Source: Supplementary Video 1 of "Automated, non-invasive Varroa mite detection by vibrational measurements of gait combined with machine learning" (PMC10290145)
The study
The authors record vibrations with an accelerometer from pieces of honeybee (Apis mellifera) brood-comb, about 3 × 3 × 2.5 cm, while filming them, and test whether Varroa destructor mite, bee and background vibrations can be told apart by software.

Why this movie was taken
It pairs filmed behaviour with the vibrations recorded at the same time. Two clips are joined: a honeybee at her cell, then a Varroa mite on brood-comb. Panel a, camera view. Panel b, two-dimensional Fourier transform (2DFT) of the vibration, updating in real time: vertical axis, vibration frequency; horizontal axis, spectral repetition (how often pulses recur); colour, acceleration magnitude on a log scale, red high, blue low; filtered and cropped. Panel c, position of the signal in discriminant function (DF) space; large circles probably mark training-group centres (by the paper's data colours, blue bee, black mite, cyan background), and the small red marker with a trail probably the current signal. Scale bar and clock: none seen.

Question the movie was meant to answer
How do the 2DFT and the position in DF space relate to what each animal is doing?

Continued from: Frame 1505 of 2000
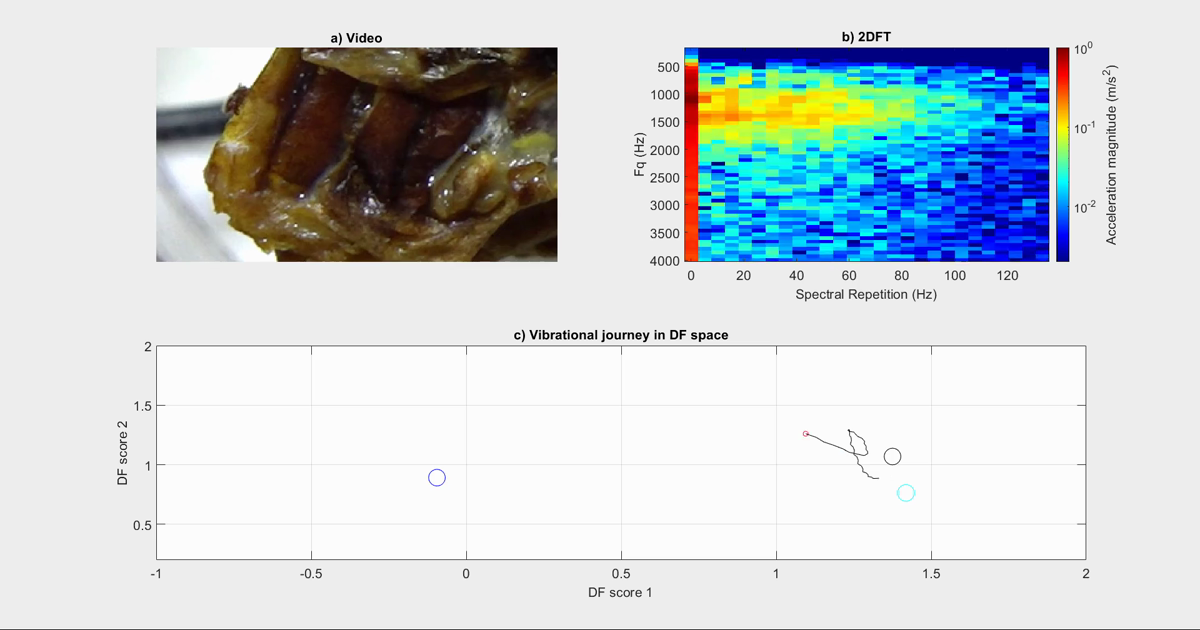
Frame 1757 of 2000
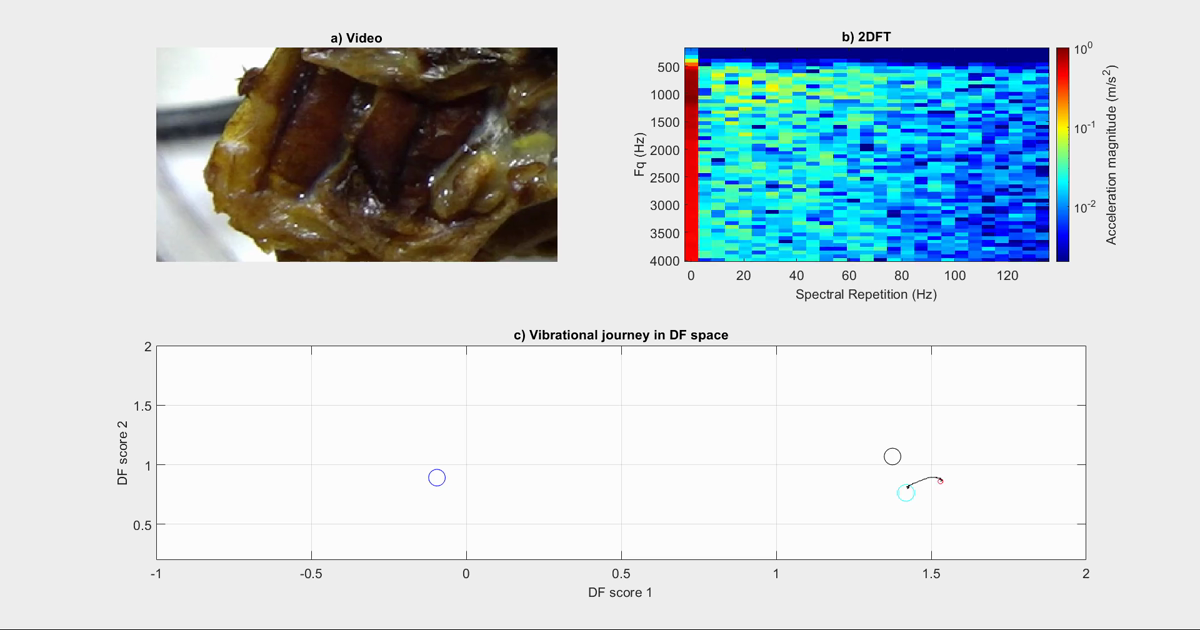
The mite makes one last strong contact, keeps climbing slowly for a little under one body length, then stops near the cell wall's upper edge with its legs spread on the wax. Its later steps are almost silent: its legs and body still move long after the strong vibration has gone. A mite that sets down and peels its foot pads gently would probably give so little force.

The 1000–1500 Hz band fades early, leaving faint, diffuse vibration with only brief weak patches at first near 1000–1500 Hz and lately at about 500–1000 Hz, mostly below 50 Hz repetition, and no clear step rhythm. Sensor noise could explain much of this.

The strong contact first carries the signal to about 0.9 on score 1 and 1.45 on score 2; it then passes through the mite centre and settles around background. It is already there while the mite is still stepping, and hardly changes when the mite stops. A visible, walking mite can therefore read as empty comb, so detection probably depends on catching active bouts rather than on movement alone.

Score 2 falls as the energy at 900–1600 Hz drops away, as it did in the bee clip, so it seems to depend on which frequencies carry the pulses.

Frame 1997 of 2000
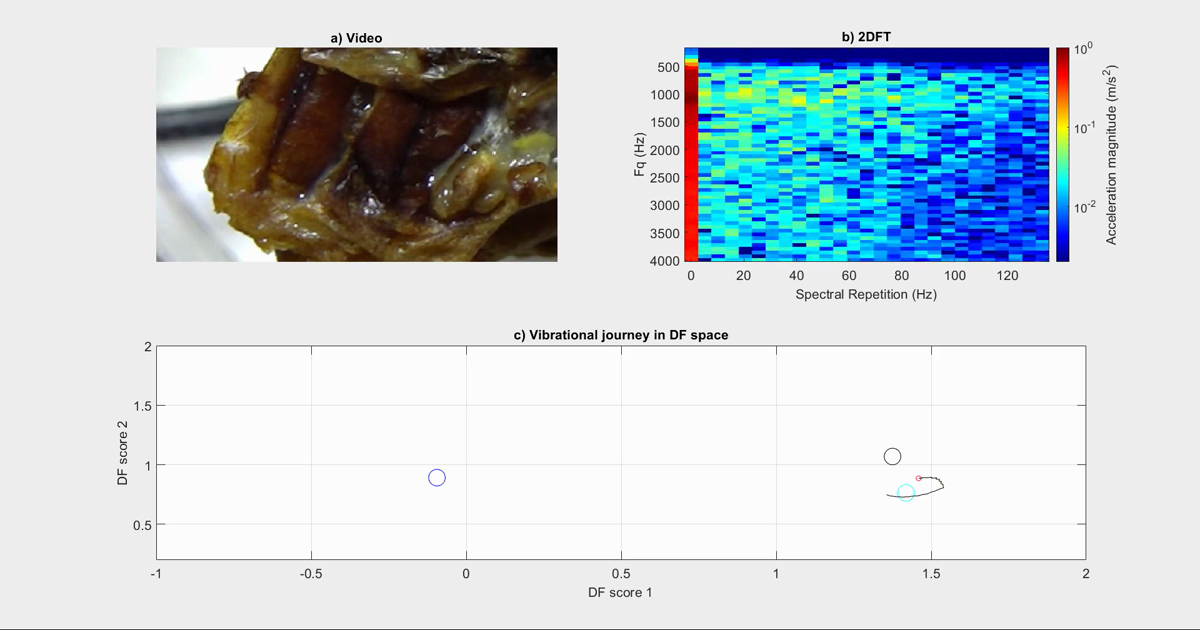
The mite stands motionless for the first half of this interval, then re-grips: its body tips, its legs shift, and it settles again about an eighth of a body length lower before becoming still. The only clear bout of vibration comes at about the same time, so this small adjustment of the feet is probably its source.

Faint, diffuse vibration comes first, while the mite is still. A bout then rises at about 800–1500 Hz, mostly below 85 Hz repetition and without a clear step rhythm. It weakens and drops toward 500–1100 Hz, nearly vanishes, and ends with faint patches near 800–1100 Hz. The steady peak near 1100 Hz stays put even when the mite does not move, so it belongs to the comb or the background rather than to footfalls.

The bout lifts the signal from near background almost to the mite centre. The signal then falls back to background and ends at about 1.46 on score 1 and 0.89 on score 2, still slightly nearer background. Score 2 again rises with pulses near 1000–1500 Hz. A resting mite is therefore readable only when it shifts its feet, although it never resembles the bee.

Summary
Comb transmits the forces animals put into it, so leg, mandible or body contacts reach the accelerometer as pulses. No clock is shown, so times are frames. The 2DFT display appears rescaled to its strongest steady frequency in every frame, so it shows proportions, not absolute force.

In frames 1–997 the bee nods and probes with her antennae in the cell mouth but does not emerge. After about frame 541 she turns and draws back, her eye disappears behind the rim, and a loose wax flap rises toward the opening. She pushes forward briefly near frame 870 and then withdraws further. She alternates lulls with forceful bouts, mostly at 600–850 Hz. A smooth pulse at 1200–1900 Hz comes near frame 450, and sharper contacts reach 4000 Hz near frames 497 and 633, the latter a pair about 20 ms apart. Pushing with the legs or body, or biting wax, probably causes these; no stroke is visible.

From frame 1001 the movie shows a mite on another comb. A Varroa comes round the lower outer edge by about frame 1045, climbs roughly four body lengths with its forelegs often raised, and stops near frame 1700. It re-grips near frame 1880 and is otherwise still. Judged against steady noise, its bouts are several times weaker than the bee's, mostly at 700–1600 Hz, and the strongest fall near frames 1381, 1485 and 1521.

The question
The movie answers this in part. Score 1 falls as the 600–850 Hz band strengthens, and score 2 rises as energy at 900–1600 Hz grows relative to it. The signal is nearest the presumed bee centre in about 97% of the bee clip. It is nearest the mite centre in about 98% of frames 1045–1560, while the mite walks, and nearest background in about 95% of frames 1705–1860, while it rests. The small re-gripping movement lifts it back almost to the mite centre.

The match with behaviour is not complete. From about frame 1570 to 1700 the mite still walks but reads mostly as background, and bee lulls reach about 0.87 on score 1, past halfway toward mite and background. The bee's visible movement hardly follows her vibration, so much of her activity is probably hidden in the cell. One animal on each comb also confounds species with comb piece.

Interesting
The bee ends further inside her cell than she began, with the flap standing up before her. She could be turning to work on another part of the capping, since the new adult chews it away, or simply resting. Confidence is low to moderate. Close-up high-speed video of mandibles and legs, synchronised with vibration through complete emergences, would tell.

Each clip keeps its own steady peak, near 710–775 Hz for the bee and 1025–1150 Hz for the mite, even when the mite is out of view or motionless. The difference in dominant band may therefore come partly from the comb pieces rather than from the animals. Harmonics of thoracic pulses, which bees in hives make mostly at 300–450 Hz (PMC5298260), could also add to the bee's band. Calibrated taps on each piece, then both animals recorded on the same piece, would separate these.

The mite walks both with and without detectable vibration. Foot pads may normally peel quietly, with occasional slips or abrupt releases dominating detection; one bout suggests a pulse about 12 ms long. This is a guess. An isolated strong pulse stays on display for roughly 20–30 frames, probably the length of the analysis window, so several bouts may be single contacts. High-speed leg tracking on comb of different roughness and wax content, synchronised with vibration, could show whether pulses follow release, attachment or slipping.

